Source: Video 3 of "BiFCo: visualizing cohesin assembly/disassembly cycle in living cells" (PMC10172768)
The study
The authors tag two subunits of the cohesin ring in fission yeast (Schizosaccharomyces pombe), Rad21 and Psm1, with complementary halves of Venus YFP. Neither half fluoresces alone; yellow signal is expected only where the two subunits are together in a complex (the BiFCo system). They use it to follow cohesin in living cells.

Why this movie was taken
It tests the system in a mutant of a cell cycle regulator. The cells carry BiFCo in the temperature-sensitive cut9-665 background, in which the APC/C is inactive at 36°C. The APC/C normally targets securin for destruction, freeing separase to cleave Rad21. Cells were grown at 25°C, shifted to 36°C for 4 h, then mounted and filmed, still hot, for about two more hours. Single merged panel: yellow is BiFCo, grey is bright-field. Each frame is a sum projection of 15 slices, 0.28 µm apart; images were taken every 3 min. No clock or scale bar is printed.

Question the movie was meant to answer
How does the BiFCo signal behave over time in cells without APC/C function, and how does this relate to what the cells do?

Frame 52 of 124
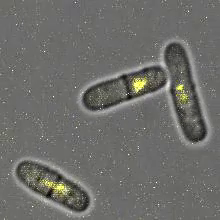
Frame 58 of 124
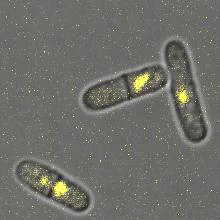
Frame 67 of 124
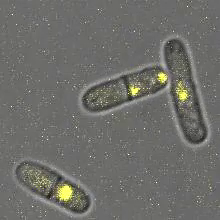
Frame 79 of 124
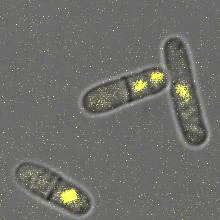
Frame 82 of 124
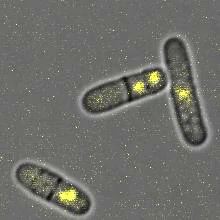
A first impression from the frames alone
Nuclear mass divides only after the septum has formed, while both halves keep BiFCo. Seen: a septum spans this cell by about frame 32 beside one undivided mass. Around half an hour later the mass turns oblique (frames 52-58), and by frame 64 it is two bright masses, one at the wall and one at the tip. Established: anaphase needs APC/C-dependent release of separase, and in this study's cycling cells BiFCo dims sharply as nuclei part. Inference: the speed and the pole-to-pole placement look like spindle elongation confined to a half-length compartment, but most of the Rad21-Psm1 signal survives. A leaky block with little cohesin cleavage, a spindle pulling unseparated chromatids apart, or tearing of the nucleus could each produce this. Separation of masses without the expected BiFCo loss is the main event the background does not predict.

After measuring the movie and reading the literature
Mutant nucleus splits after the wall forms
In one of three filmed yeast cells lacking a key cell-division enzyme, the dividing wall formed first and the chromatin split about half an hour later inside one half of the cell while keeping most of its cohesin signal; the authors already show this cell in their Figure 5A.

The event is real, seen in 1 of 3 cells, and the authors show that cell. No spindle, securin, centromere or envelope marker was filmed, so what drives it is untested.

The left cell of the touching pair lays down a septum from about frame 25, deep by 37-40, beside one undivided cohesin-rich mass; the other half is empty. The mass is single to frame 58, a curved band at 61 and two masses at 64, one near the wall and one at the tip. At 3 min per distinct image, this comes 24-39 min after the septum. The masses reach about 30 px apart (perhaps 6 um), then drift back until they almost touch from about frame 100.

Did chromatin divide? The movie alone cannot say. Fig 5A shows histone in this cell: one mass, a band, then two masses. That removes the first reader's worry that only cohesin-rich lobes had parted.

Was cohesin kept? Both masses stay bright, but the amount is uncertain. From the stretched stage to the split, the signal holds at 0.88-0.97 relative to the two neighbouring cells. From the images before a brightness rise shared by all three cells at frame 58, it holds at only 0.64-0.83. I could not decide whether that rise is optical or biological, and about a quarter of nuclear pixels are clipped. So a loss of up to a third is possible. A loss like the control's is unlikely: one division in Video 1 falls to 0.25, and the paper gives almost 70%.

What could do this? A leaky block with partial cleavage fits best, narrowly ahead of a spindle pulling uncleaved chromosomes apart. Both would use a spindle in a half-length compartment, which is inference from the axial stretch and later return. Spindle-free fission is reported without such a stretch. The septum did not tear the mass, since the wall was already in place.

The other two cells do not split. One moves its mass whole to one side, the displacement known for cut9-665 and Slp1 depletion. No other movie carries the mutant.

What is new? Little. The paper says that cells with segregation defects after septation keep BiFCo through mitosis and that signal does not decay in anaphase. Its 'no decay' is not quantified for this cell, and my less favourable baseline leaves room for some. The masses' return is not discussed in the passages I read. The original cut9 paper could not be read.

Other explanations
(1) Leaky block: some securin is lost and part of Rad21 is cleaved. For: near-equal masses; the 0.64-0.83 retention from the earlier baseline would fit partial cleavage beginning as the mass stretches, as wild-type decay does; some cut alleles are called hypomorphic. Against: the loss is well short of wild type, and none or little is seen from the later baseline. About 0.45. (2) A spindle pulls unseparated chromosomes apart without cleavage. For: bulk signal retained; 7:12 at first. Against: about 1:1 three minutes later; no spindle marker. About 0.3. (3) Spindle-free nuclear fission (PMC2953530): reported without dumbbell elongation and reduced by a separase mutant (43% to 11.5%); here the mass stretches fast along the axis. About 0.08. (4) Cleavage masked by new assembly or by stable reconstituted YFP. For: signal keeps rising after the split. Against: the tags dim in control cells. About 0.12. (5) Tearing by the septum: the wall was already deep, and the dividing mass lay beside it. About 0.03. (6) Projection or display artefact as the source of the two masses: against it, the histone channel and 11 consecutive images (u20-u30) with valley/peak at or below 0.26. About 0.02.

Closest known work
Nearest: the source paper PMC10172768 (opened), same cell and event. Outside it, PMC7814194 (opened passages): cut9-665 among mitotic mutants whose undivided nucleus is displaced by actin, giving a nucleated and an empty compartment after septation; cut7 survivors resume division as diploids at permissive temperature. Differs: no later split at 36 C and no cohesin readout in the passages read. PMC9340479 (opened passages): Slp1 depletion, septation with condensed undivided chromosomes and an empty half. PMC2953530 (opened passages): spindle-free nuclear fission. PMC2213707: cut9-665 tested for extra septa. PMC10823497: wild-type spindle dynamics peak near 35 C. PMC10003635: separase review. Samejima and Yanagida 1994, 'Bypassing anaphase by fission yeast cut9 mutation', is the likely older precedent; not found by search, not read. Left as new: only the return of the two masses and the uncertain size of the loss, in one cell.

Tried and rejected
Measurements against my reading: with the earlier baseline (u15-17) this nucleus gained less than its neighbours, so 17-36% may have been lost by the split. Thresholded nuclear signal falls more than compartment total (0.82 against 0.90). At frame 64 the masses are unequal (7:12). From about frame 103 the valley rises to 0.6-0.8, so at late times they are lobes nearly in contact rather than clearly two masses.
Rejected: a check (cell axis misplaced, nucleus clipped; redone). A separation rate: the pre-split 'distance' is an artificial halving of one body, so I give no rate. Background noise as proof of an acquisition step: a mean rise of 1.47 turned out to be ordinary variation. Video 2 panel total as a quantitative control. Histone masses could be judged only by eye; each looks dimmer after the split.

